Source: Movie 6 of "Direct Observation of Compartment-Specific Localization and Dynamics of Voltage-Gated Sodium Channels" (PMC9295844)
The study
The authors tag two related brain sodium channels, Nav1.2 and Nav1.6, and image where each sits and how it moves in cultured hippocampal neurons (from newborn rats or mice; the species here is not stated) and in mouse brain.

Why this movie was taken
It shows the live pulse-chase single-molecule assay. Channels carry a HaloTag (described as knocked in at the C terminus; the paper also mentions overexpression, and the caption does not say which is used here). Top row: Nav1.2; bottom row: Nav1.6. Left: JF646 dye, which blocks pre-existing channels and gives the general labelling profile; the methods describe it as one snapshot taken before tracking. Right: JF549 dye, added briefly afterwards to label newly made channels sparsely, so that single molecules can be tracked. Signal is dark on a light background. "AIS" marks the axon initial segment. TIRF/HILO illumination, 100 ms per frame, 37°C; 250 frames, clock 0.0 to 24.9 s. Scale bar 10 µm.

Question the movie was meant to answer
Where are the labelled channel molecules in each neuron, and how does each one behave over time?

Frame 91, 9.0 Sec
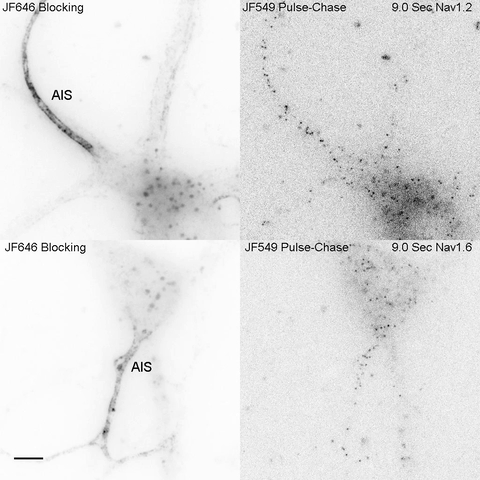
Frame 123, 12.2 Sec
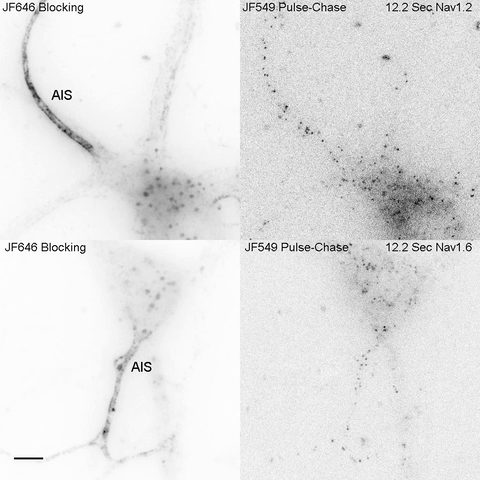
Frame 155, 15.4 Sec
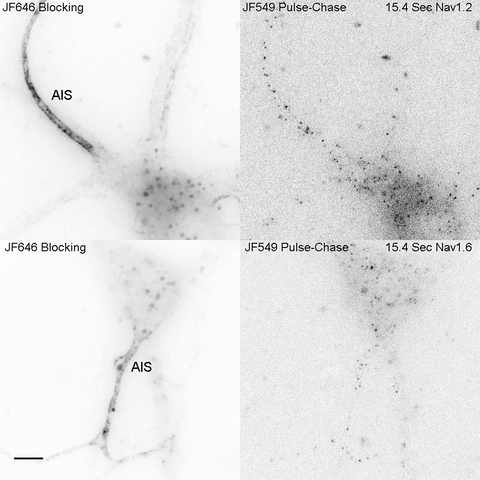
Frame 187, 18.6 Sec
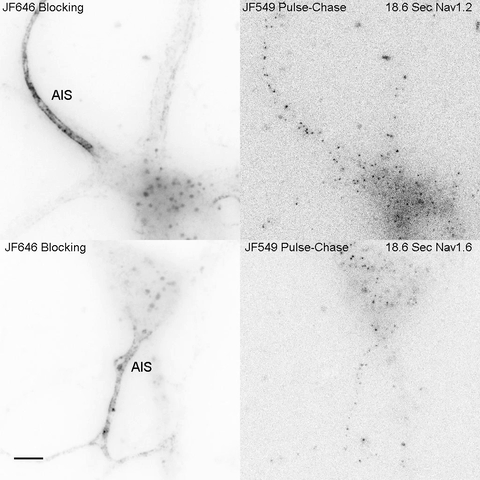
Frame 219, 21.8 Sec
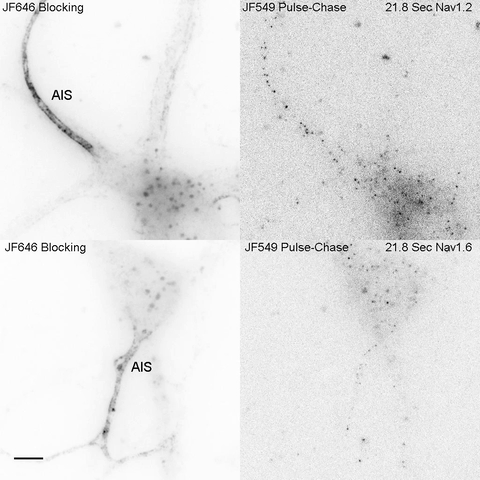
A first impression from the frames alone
Moving channel carriers repeatedly stop beside puncta that are already fixed. The notes record five stops or slowdowns next to a resident punctum. In the Nav1.2 AIS these are the distal bright site at about 8 s (a departure from it follows at 12.7 s), the mid-AIS cluster at 11.4 s, a resident from about 16 to 17.5 s, and another resident near 24.9 s. In Nav1.6, a punctum stops beside a held one at the axon entrance at about 14 s. Other work describes actin-rich patches in the AIS that stall vesicles. My inference is that some 'anchored' puncta mark shared docking or stalling sites and may be parked vesicles, not surface channels tethered by ankyrin-G. Restarting after several seconds fits parking. Puncta are dense along the AIS, so chance coincidence is a serious alternative.

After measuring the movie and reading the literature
Moving sodium-channel spots pause, but not preferentially beside others
In one nerve cell, spots carrying newly made sodium channels pause and restart along the start of the axon, but in a small sample their pauses fall no closer to already fixed spots than chance predicts.

Newly made sodium channels enter the axon of these cultured neurons as moving spots, against a row of spots that hardly move. The first reader saw moving spots stop next to fixed ones and suggested shared docking or stalling places. The test that claim needs, closeness beyond chance, came out negative. The test of cause, imaging with actin, ankyrin-G or a surface-only label, cannot be run on this movie.

Fixed spots are so dense that about half to two thirds of the path lies within 1 µm of one. In one Nav1.2 neuron, 7-13 pauses on five tracks lie on average 0.8-1.4 µm from the nearest fixed spot, like randomised positions (p 0.18-0.91). My first pause rule missed one of the stops; rules that include it gave the same answer. Carriers do not spend extra time near residents. One result leans the other way: the reader's four Nav1.2 stops alone average 0.58 µm, closer than chance at borderline level (p 0.06-0.28), but they were chosen after the fact and come from two carriers. A weak preference would be missed.

The stops themselves are real: four stops and one slowdown among the five listed. Kymographs show continuous tracks and drift is under a tenth of a micrometre. One carrier halts 36.7 µm from the soma for about four seconds, halts again at 44.1 µm for 1.5 s, and is slowing near 50 µm when the movie ends. Another sits in the mid-segment cluster, with a step up and down in intensity, and moves on. In Nav1.6 a spot darts to the axon entrance, sits beside a held spot for about 1.4 s and disappears. The distal stop is over 1 µm from its neighbour. One carrier passes six residents at speed before stopping, and the 44.5 µm site delays one carrier while another crosses it freely.

One small part of the idea survives. Two of 22 early static spots stayed still for 2-4 s and then moved off, so a few apparently bound spots in this axon are probably parked carriers. Whether the others are anchored surface channels is untested.

The source paper's Fig. 13A shows stable and moving tracks, and the moving ones contain slow stretches; the passages read do not analyse pause positions. Stalling at actin patches in this region is known under forced myosin-V recruitment, and a review describes stationary cargo impeding moving cargo; its two primary papers could not be opened.

Verdict: real pauses, ordinary stop-and-go transport, proximity largely explained by density.

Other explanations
1. Shared docking or stalling sites (actin patches, the first reader's idea), about 12%. For: a second spot steps in and out at 27.1 and 44.1 µm; engineered AIS anchoring at actin patches is known; borderline post hoc closeness. Against: no enrichment in rule-based tests; site 44.5 is crossed freely by another carrier. Patches without a resident channel would be invisible here.

2. Physical obstruction by the resident, about 3%. For: at 36.7, 44.1 and 50.2 µm the carrier sits just short of the resident. Against: all one carrier; others pass residents at speed; 1.06 µm is far for contact.

3. Pauses at microtubule ends unrelated to channel spots: compatible with the best explanation and a possible mechanism. For: vesicles pause at and traverse the same positions in worm axons. Against: untested here.

4. Artefact (drift, tracker locking to a resident, flicker), under 5%. Drift at most 0.07 µm; resident-subtracted kymographs show continuous tracks. The final Nav1.6 disappearance could be bleaching.

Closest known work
Nearest opened for the site: PMC5581344 (passages). Forced myosin-V recruitment stalls peroxisomes and Rab3 vesicles at AIS actin patches. Same: discrete AIS stall sites. Differs: engineered motors, other cargo, actin imaged; without recruitment Rab3 showed no apparent actin colocalisation.

Nearest opened for the cargo: PMC4398423 (passages). Nav1.6 pulse-chase: surface-inserted AIS channels are immobile at once, and mobile GFP puncta, likely vesicles, move through the AIS. Differs: no pause-to-resident analysis in the passages read.

PMC6823667 (review, opened): stationary cargo can impede moving cargo, especially at actin-rich regions, citing Sood 2018 (PMC13083050) and Che 2016 (PMC4695265). Both primaries were tried and could not be opened; by title they are the nearest match to the claimed effect.

PMC7873188 (opened): vesicles pause at and traverse the same microtubule-end positions in C. elegans. PMC7186529 (opened): AIS actin patches proposed as cargo filters.

What is left as new: only that two of 22 static Nav1.2 spots moved off, a small detail of known stop-and-go transport.

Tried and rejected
- Drift, repeated frames, saturation: rejected.
- Pause enrichment beside residents, with uniform and circular-shift nulls, three resident thresholds, several speed rules and dwell: none significant. The first rule missed the 44.1 µm stop; rules that include it did not change the result.
- Reader's four Nav1.2 stops alone: borderline, post hoc.
- 2D distances at chosen stops and slow points: about 0.5-1.5 µm (one 2.3 µm at the higher cut-off), path average about 1.1 µm.
- Common stall site at 44.5 µm: rejected. Both carriers slow somewhat over 47-50 µm, too few to interpret.
- Restart triggered by a passing carrier: near 16 µm a static spot leaves just after another arrives; a second candidate near 28 µm was only passing. One case is not evidence.
- My earlier count of about four departing static spots: reduced to two after checking how long each had been still.
- Nav1.6 AIS: too few slow carriers for a test.
- Not possible here: actin, ankyrin-G, microtubule, vesicle and surface-only labels; more cells.

